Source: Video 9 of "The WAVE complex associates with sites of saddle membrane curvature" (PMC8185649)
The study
The authors use super-resolution microscopy of motile cells, mainly human neutrophil-like cells (HL60 cells differentiated with DMSO, "dHL60"), to ask how the WAVE complex, an activator of the actin-nucleating Arp2/3 complex, is organised at the plasma membrane and what it contributes to cell shape.

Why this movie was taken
It belongs to experiments testing which partners of the WAVE complex matter for protrusions. It shows an ARP2-null dHL60 cell (CRISPR/Cas9 knockout of a subunit of the Arp2/3 complex) stimulated with the chemoattractant fMLP (10 nM). The cell expresses Hem1-EGFP, a tagged subunit that reports the WAVE complex (shown in white on black); there is no separate membrane or actin marker. Single panel. Imaging is TIRF-SIM, which shows only the part of the cell close to the coverslip. 20 frames, one every 5 s; the printed clock (min:s) runs from 00:00 to 01:35. Scale bar 5 µm.

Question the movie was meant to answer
Where is the WAVE complex in a stimulated cell that lacks ARP2, and how does its distribution change over time?

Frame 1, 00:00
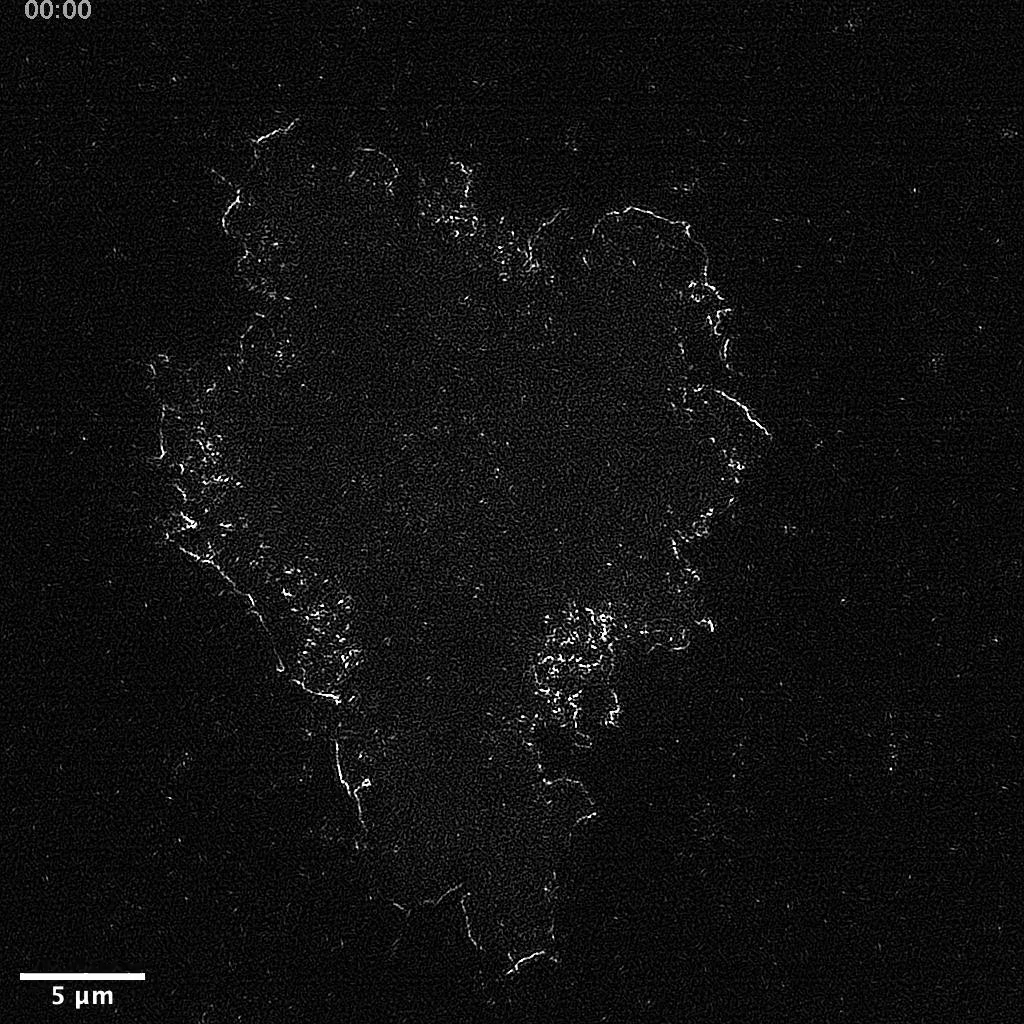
In a neutrophil-like cell, fMLP acts through a G-protein-coupled receptor to activate Rac. Rac-GTP, together with membrane phospholipids, recruits the WAVE complex from the cytosol to the plasma membrane. There WAVE switches on Arp2/3, which nucleates the branched actin that pushes out a sheet-like lamellipod. In wild-type cells, actin polymerisation also feeds back to strip WAVE off the membrane, which helps WAVE travel as waves. This cell lacks ARP2, so WAVE has lost its main effector. The experiment therefore asks whether WAVE still finds the membrane and organises itself without Arp2/3-built actin.

It does. Hem1 already lies along thin, often continuous lines, some several micrometres long. A much fainter Hem1 signal, probably complex that is not clustered on the membrane, fills the cell and stops at these lines, so they trace the edge of the attached cell even without a membrane marker. The lines are interrupted and spread around most of the perimeter, so WAVE has not consolidated into one broad front. The outline is angular and lobed, tapering to a narrow extension at one end. On both flanks above that taper, WAVE also forms dense fields of puncta and short curved segments inside the margin, possibly on folded or ruffled ventral membrane. The central ventral membrane is nearly empty of clusters. Whether these assemblies move or turn over needs later frames.

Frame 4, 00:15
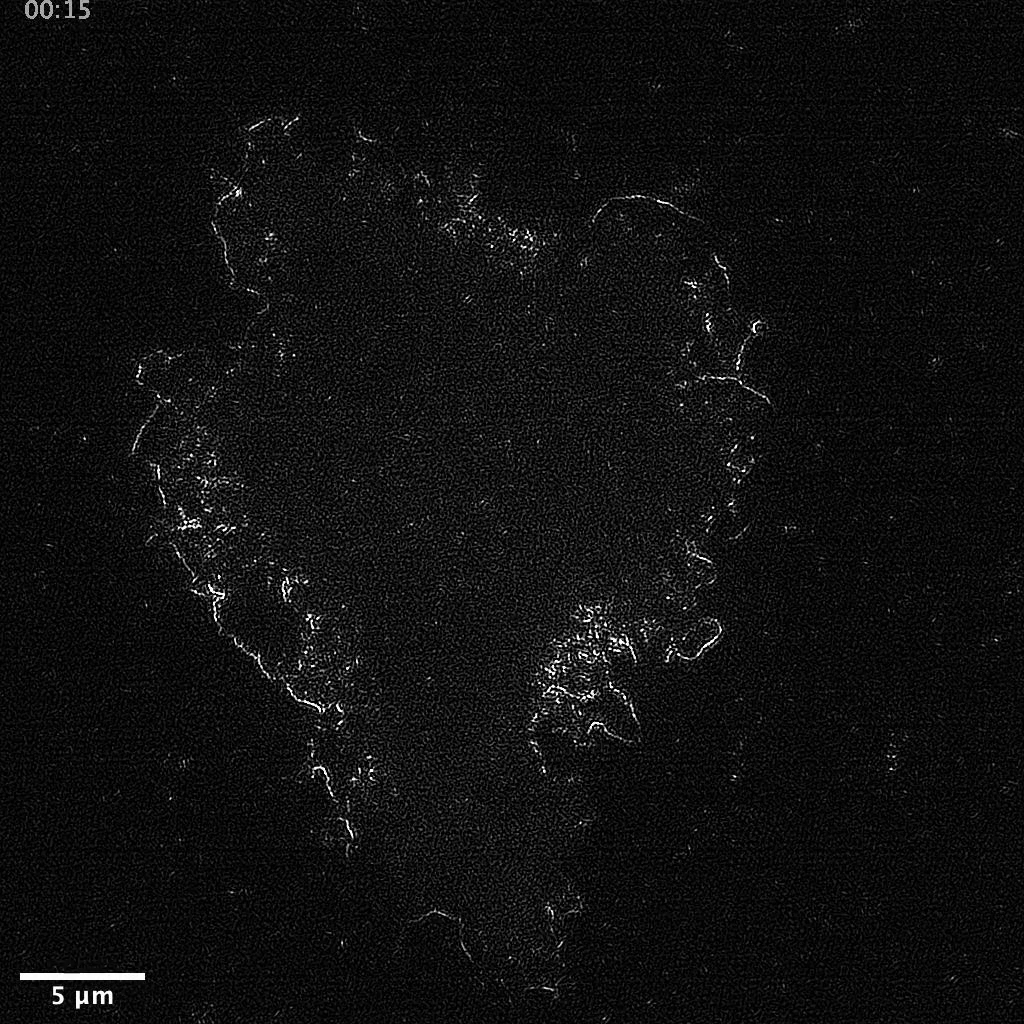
Without ARP2, WAVE is not frozen on the membrane: its lines move outward and change shape within seconds. On the flank above the taper, a WAVE line that lay nearly straight moves outward by roughly 1.5 µm in 15 s, leaving the more inward puncta field behind, sparser but in place. The faint diffuse Hem1 fills the gained area, so the cell itself is spreading, its footprint growing by about 10%, perhaps driven by formin-built actin or by pressure, and WAVE stays with the advancing edge. The arc at the opposite upper corner advances more modestly. On the other flank, a blunt segment sharpens into a point within 5 s and a small loop closes nearby, so protrusions there are narrow and the two flanks are uncoordinated.

WAVE also leaves: the line along the far side of the taper fades by 00:15. The diffuse Hem1 beneath it hardly changes, so release without Arp2/3-built actin is likelier than membrane lifting out of the TIRF field. The bright line at the tip weakens as well, yet that edge moves out by about 1 µm, so an edge can advance while it loses WAVE. The centre remains nearly empty.

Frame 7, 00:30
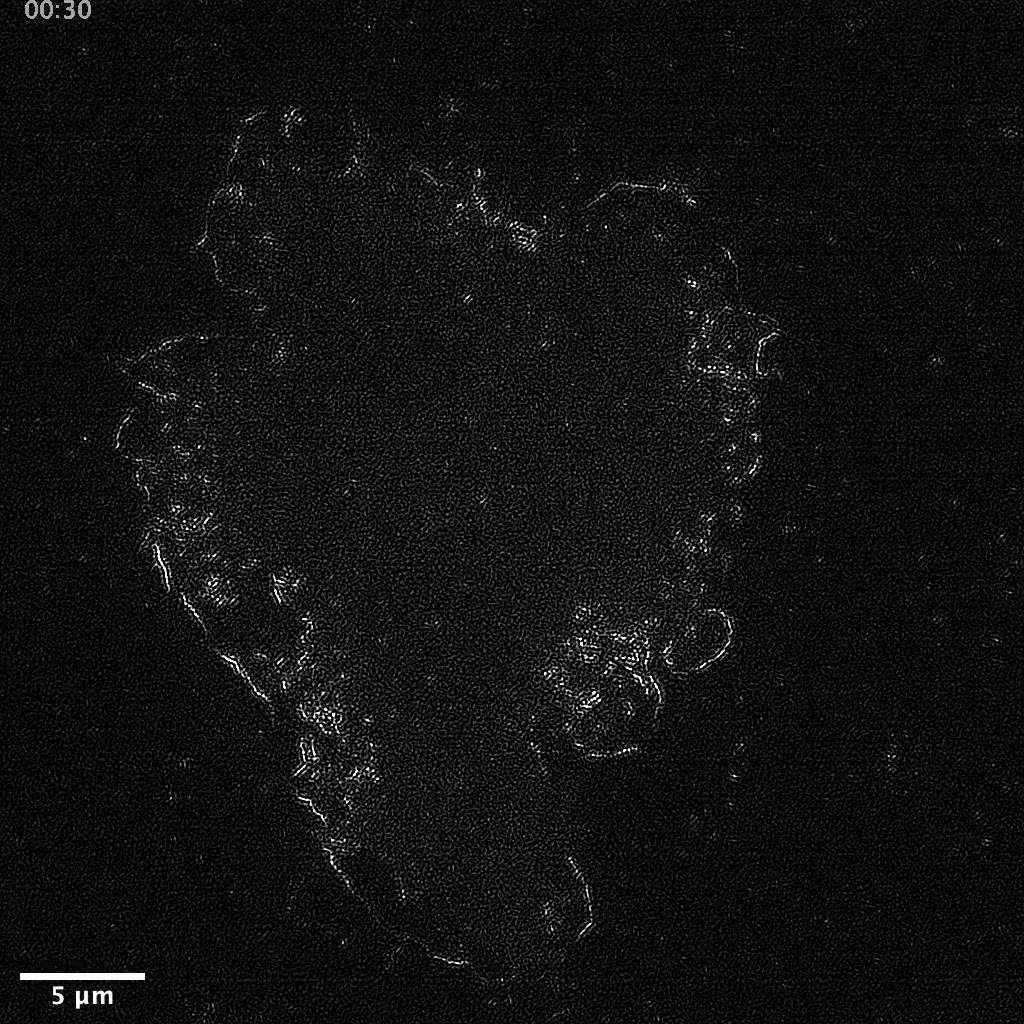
The taper, which had been losing WAVE, now regains it, so membrane can recruit the complex again within seconds without ARP2. A short segment brightens on one side by 00:20 and lengthens into an arc; a thin line then runs along the other side toward the tip by 00:25. The notch beside the tip fills in at the same time: its WAVE line flattens and moves out by nearly 2 µm, with diffuse Hem1 filling the space behind it. This suggests local protrusion with WAVE on the moving edge, although membrane settling onto the coverslip could contribute.

On the neighbouring flank, the pointed lobe fills out into a rounded one mostly by 00:25, with WAVE along its rim, and the small loop enlarges. Higher on that flank, WAVE lines an inward-curving edge between two points. Other work in neutrophils reports that WAVE prefers saddle-shaped membrane (PMC8719638), which such an edge would offer. The parallel double lines that appear by 00:30 are probably a focus artefact rather than two WAVE rows, because fixed specks outside the cell develop similar side fringes. Protrusions still form separately, with no single front, and the centre stays almost empty.

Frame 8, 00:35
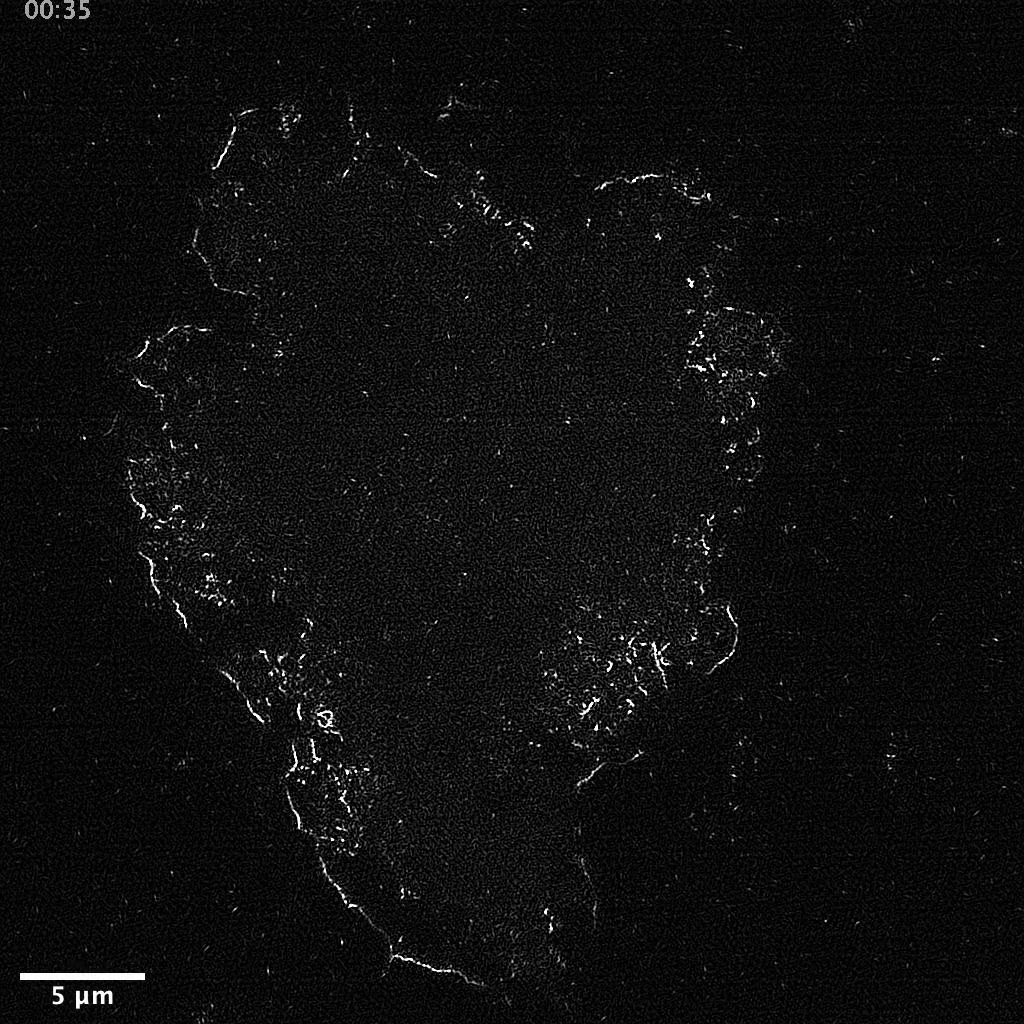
WAVE keeps moving with the margin on a five-second timescale, although the image also comes back into focus here, so small gains in brightness cannot be trusted. On one side of the taper, the segments at and near the tip extend into a longer, brighter line that lies about 0.8 µm farther out; the shift is real, but part of the brightening may be focus. The arc on the other side fades sharply despite the better focus, so WAVE has probably left it. The small loop loses its inner side but keeps WAVE along its outer rim, and part of the neighbouring lobe's rim lies about 1 µm farther out.

Higher on that flank, the line along the inward-curving edge gives way to scattered puncta. Diffuse Hem1 has filled that indentation over the preceding seconds, so the edge has bulged out rather than lifted. The shape and its WAVE line are lost together, which fits a shape preference without proving one.

Most double lines are now single, and fixed specks outside the cell sharpen at the same moment, supporting a focus artefact. The inner fields resolve into puncta, short segments and a ring about 0.6 µm wide, perhaps marking a small membrane fold or invagination.

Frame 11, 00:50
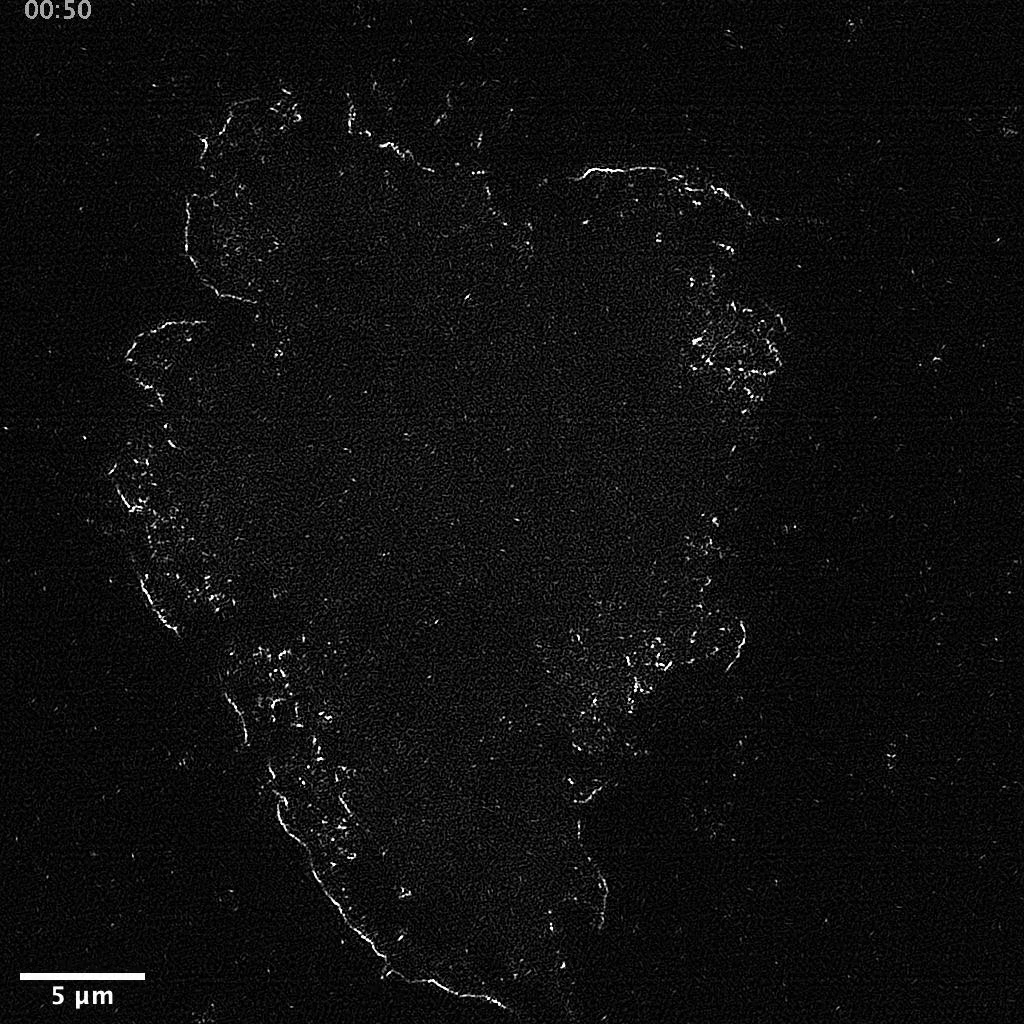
WAVE is joining separate patches into one long line along one side of the taper, so membrane-bound WAVE can extend over many micrometres without ARP2. At 00:40 the taper line brightens while the small lobe above it becomes blunt and hooks inward; the gap then closes, and by 00:50 a nearly continuous line runs about 12 µm down to the tip, which now reaches the border of the imaged field. The line also sits roughly 0.5 µm farther out, suggesting that the edge between the protrusions has advanced and smoothed, with WAVE recruited along it. New recruitment and the merging of existing patches cannot be separated here.

This is still no single front: WAVE also brightens on separate convex rims of the upper lobes, and the faded arc across the taper partly returns.

The opposite flank behaves differently. Its inner field thins markedly by 00:45, while the diffuse Hem1 there stays as strong as in the cell centre; the clusters therefore probably disperse or release WAVE, rather than the membrane lifting away. The margin of that flank draws back by about 0.5 µm meanwhile. On the taper-side flank the ring breaks up over about 10 s, so it was probably a transient fold or assembly.

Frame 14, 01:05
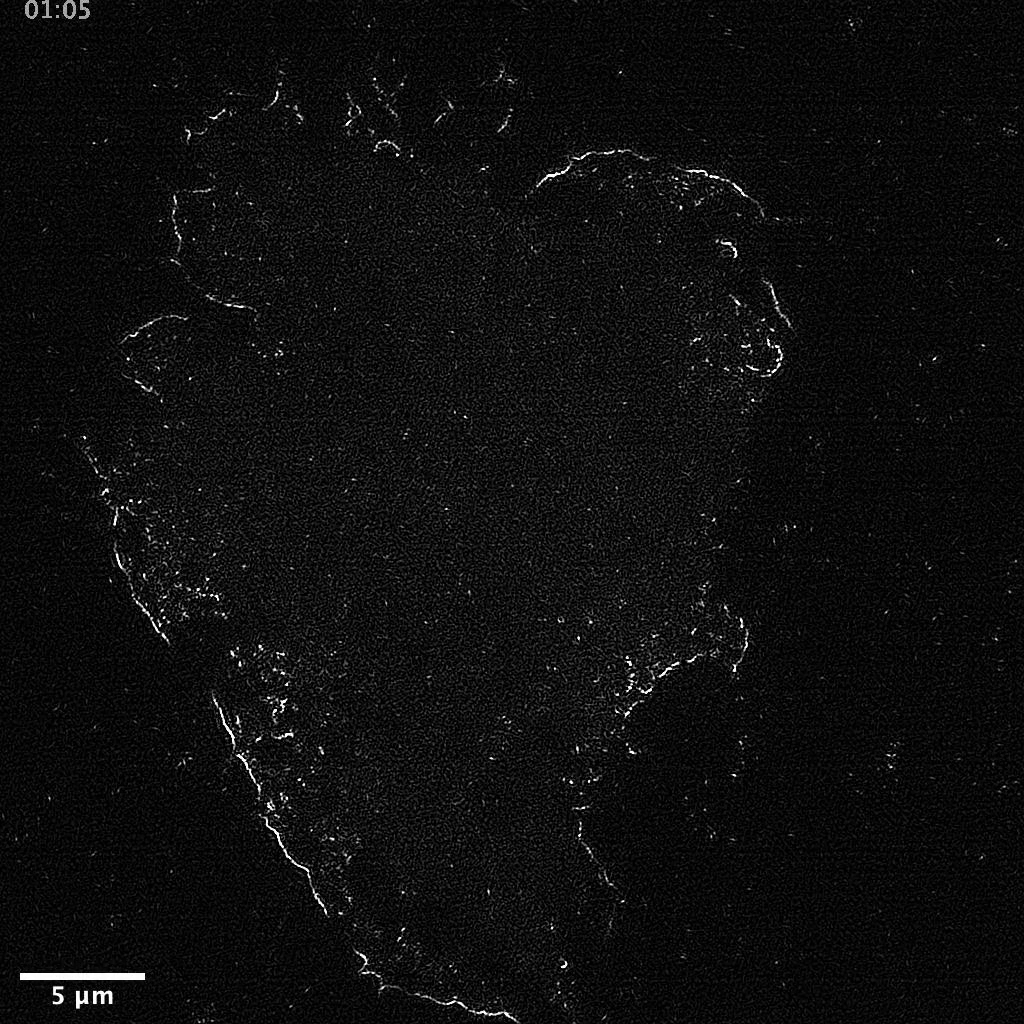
WAVE is consolidating into longer edge-bound lines on several protrusions at once, but continuity remains transient without ARP2. Along the taper, previously separate segments join over 10-15 s and extend the line about 5 µm up the flank. Meanwhile, a gap opens nearer the tip by 00:55 and splits the earlier 12 µm line. Both pieces now sit about 0.5 µm farther out, consistent with WAVE following a slowly advancing edge.

On the opposite upper lobe, a short arc and neighbouring puncta become a rim about 10 µm long, broken only by a gap of roughly 1 µm near the crest, and it lies about 0.8 µm farther out. A new line forms just below it by 01:00 as the puncta field inside thins. Those puncta may supply the rim, but release with fresh recruitment would look the same.

Lower on this flank, puncta sharpen into a line along an inward-curving edge. That margin has drawn back over the past 20-30 s, so WAVE can also line an edge that is not advancing, which again hints at a shape preference, although convex rims carry WAVE too. The top margin instead breaks into short lines along small finger-like extensions, so protrusions remain uncoordinated.

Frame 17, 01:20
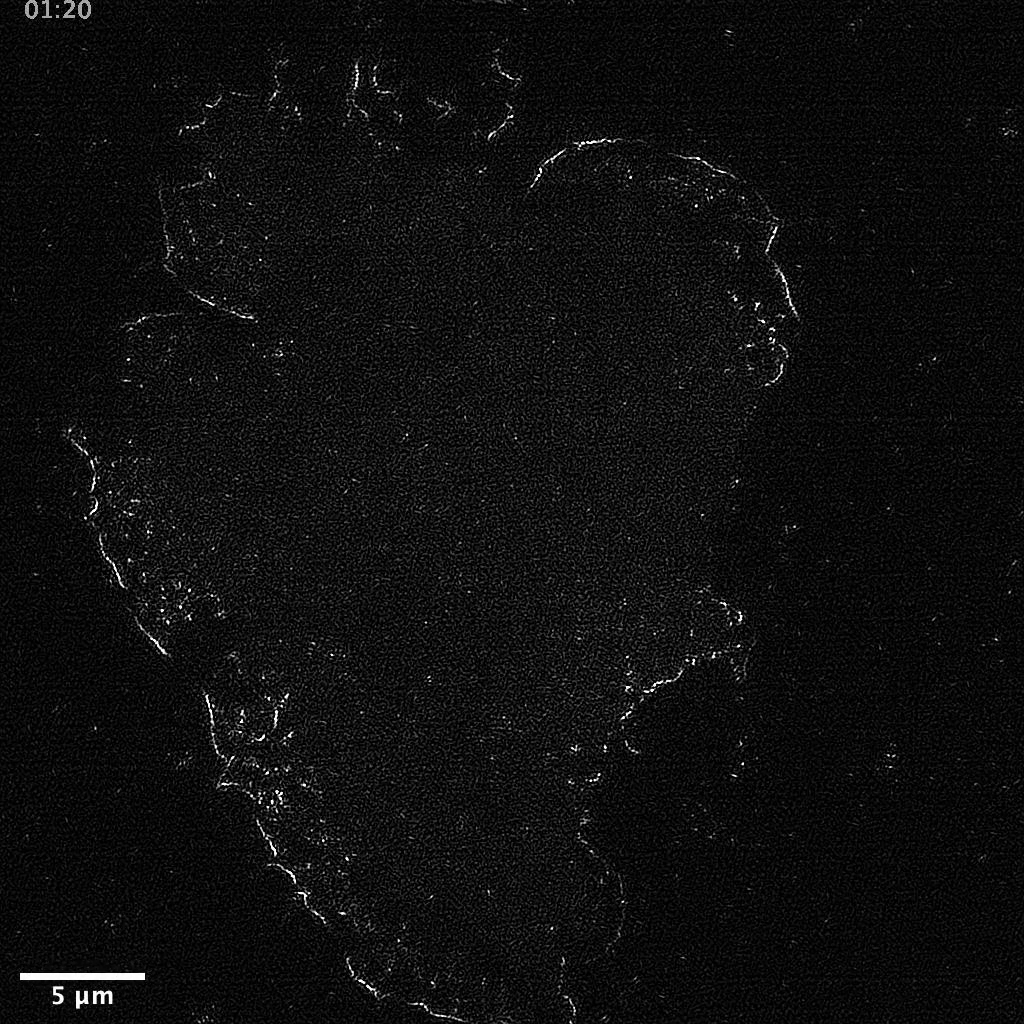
WAVE fragments along the taper without leaving the edge, so long lines still form without ARP2 but do not last. The line along the flank breaks by 01:10, and at 01:15 a small spike emerges near the break. By 01:20 this has become a pointed protrusion about 1 µm beyond the old line, with WAVE on its border. Below it, WAVE breaks into short, stepped segments, suggesting that neighbouring stretches now advance separately. Unequal local pushing by remaining actin, or pressure against uneven attachment to the cortex, could produce this; neither is visible here.

Other stretches reorganise differently. Higher on this flank, puncta become line segments as the margin moves outward. The opposite upper lobe's rim advances about 0.5 µm but dims, and the gap at its crest widens to about 2 µm, while its lower end joins the line below through an inward notch. Across the taper, a faint straight line bows into an arc.

The inward-curving edge keeps its WAVE line for 15 s while the adjacent convex rim weakens, modestly strengthening the shape-preference idea.

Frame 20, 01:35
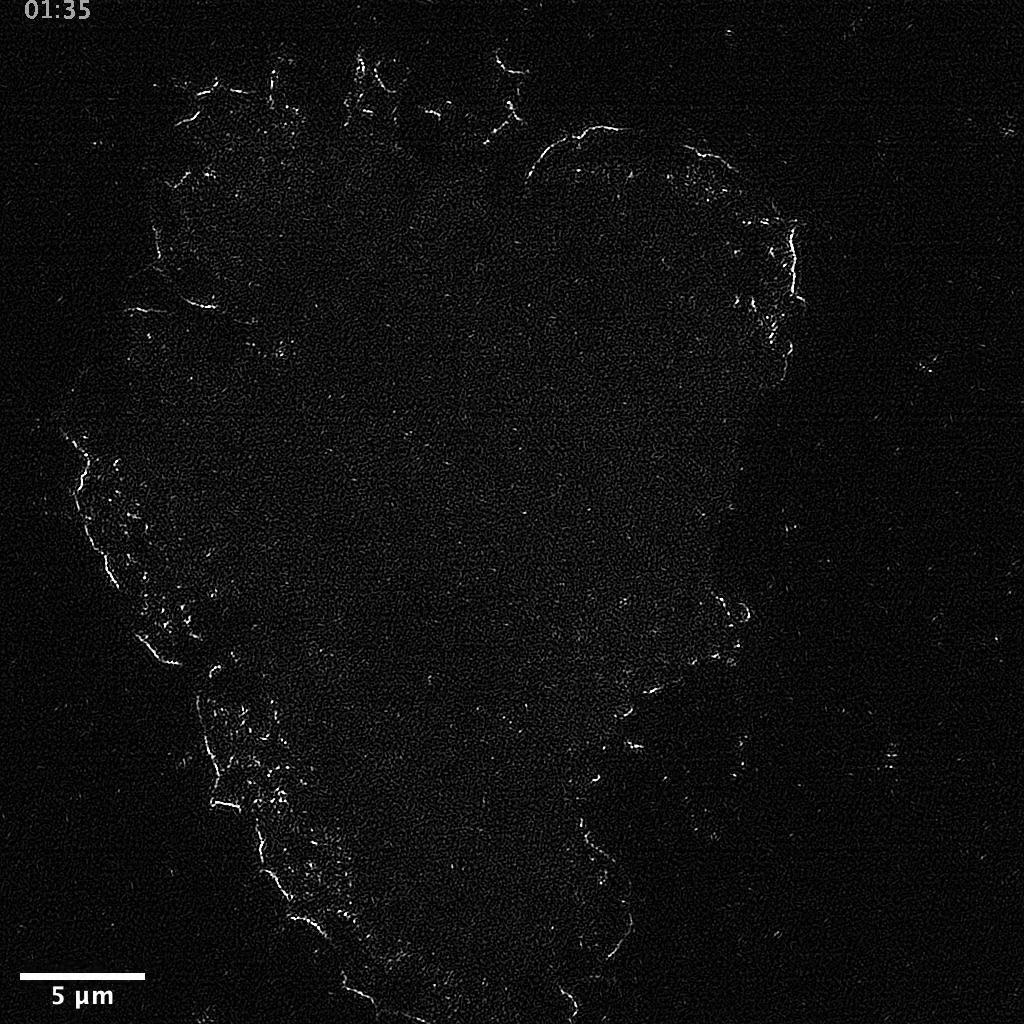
WAVE keeps following local advances to the end of the movie, again without forming a single front. On the flank above the taper, separate segments join into a line about 6 µm long as its upper part moves outward by roughly 0.5 µm. Lower down, WAVE concentrates on the tip-facing border of the pointed protrusion, which shifts about 0.7 µm toward the taper's tip, and the neighbouring stretches sharpen into scalloped steps with puncta accumulating inside. This fits uneven pushing without branched actin, though the force source is unseen.

On the opposite upper lobe, the inward notch fills out by about 1 µm, mostly by 01:30, while the line there straightens and brightens. WAVE meanwhile thins along the crest.

The inward-curving edge below keeps its line until 01:25, then breaks into patches by 01:35, although the edge keeps its position and curve; shape alone therefore does not hold WAVE. WAVE also thins along the cleft on the other flank, but there the two lobes are closing against each other, so the edge itself is disappearing. Overall, ARP2 is dispensable for recruitment, line formation and redistribution here; whether it is needed for coordination requires a wild-type comparison.

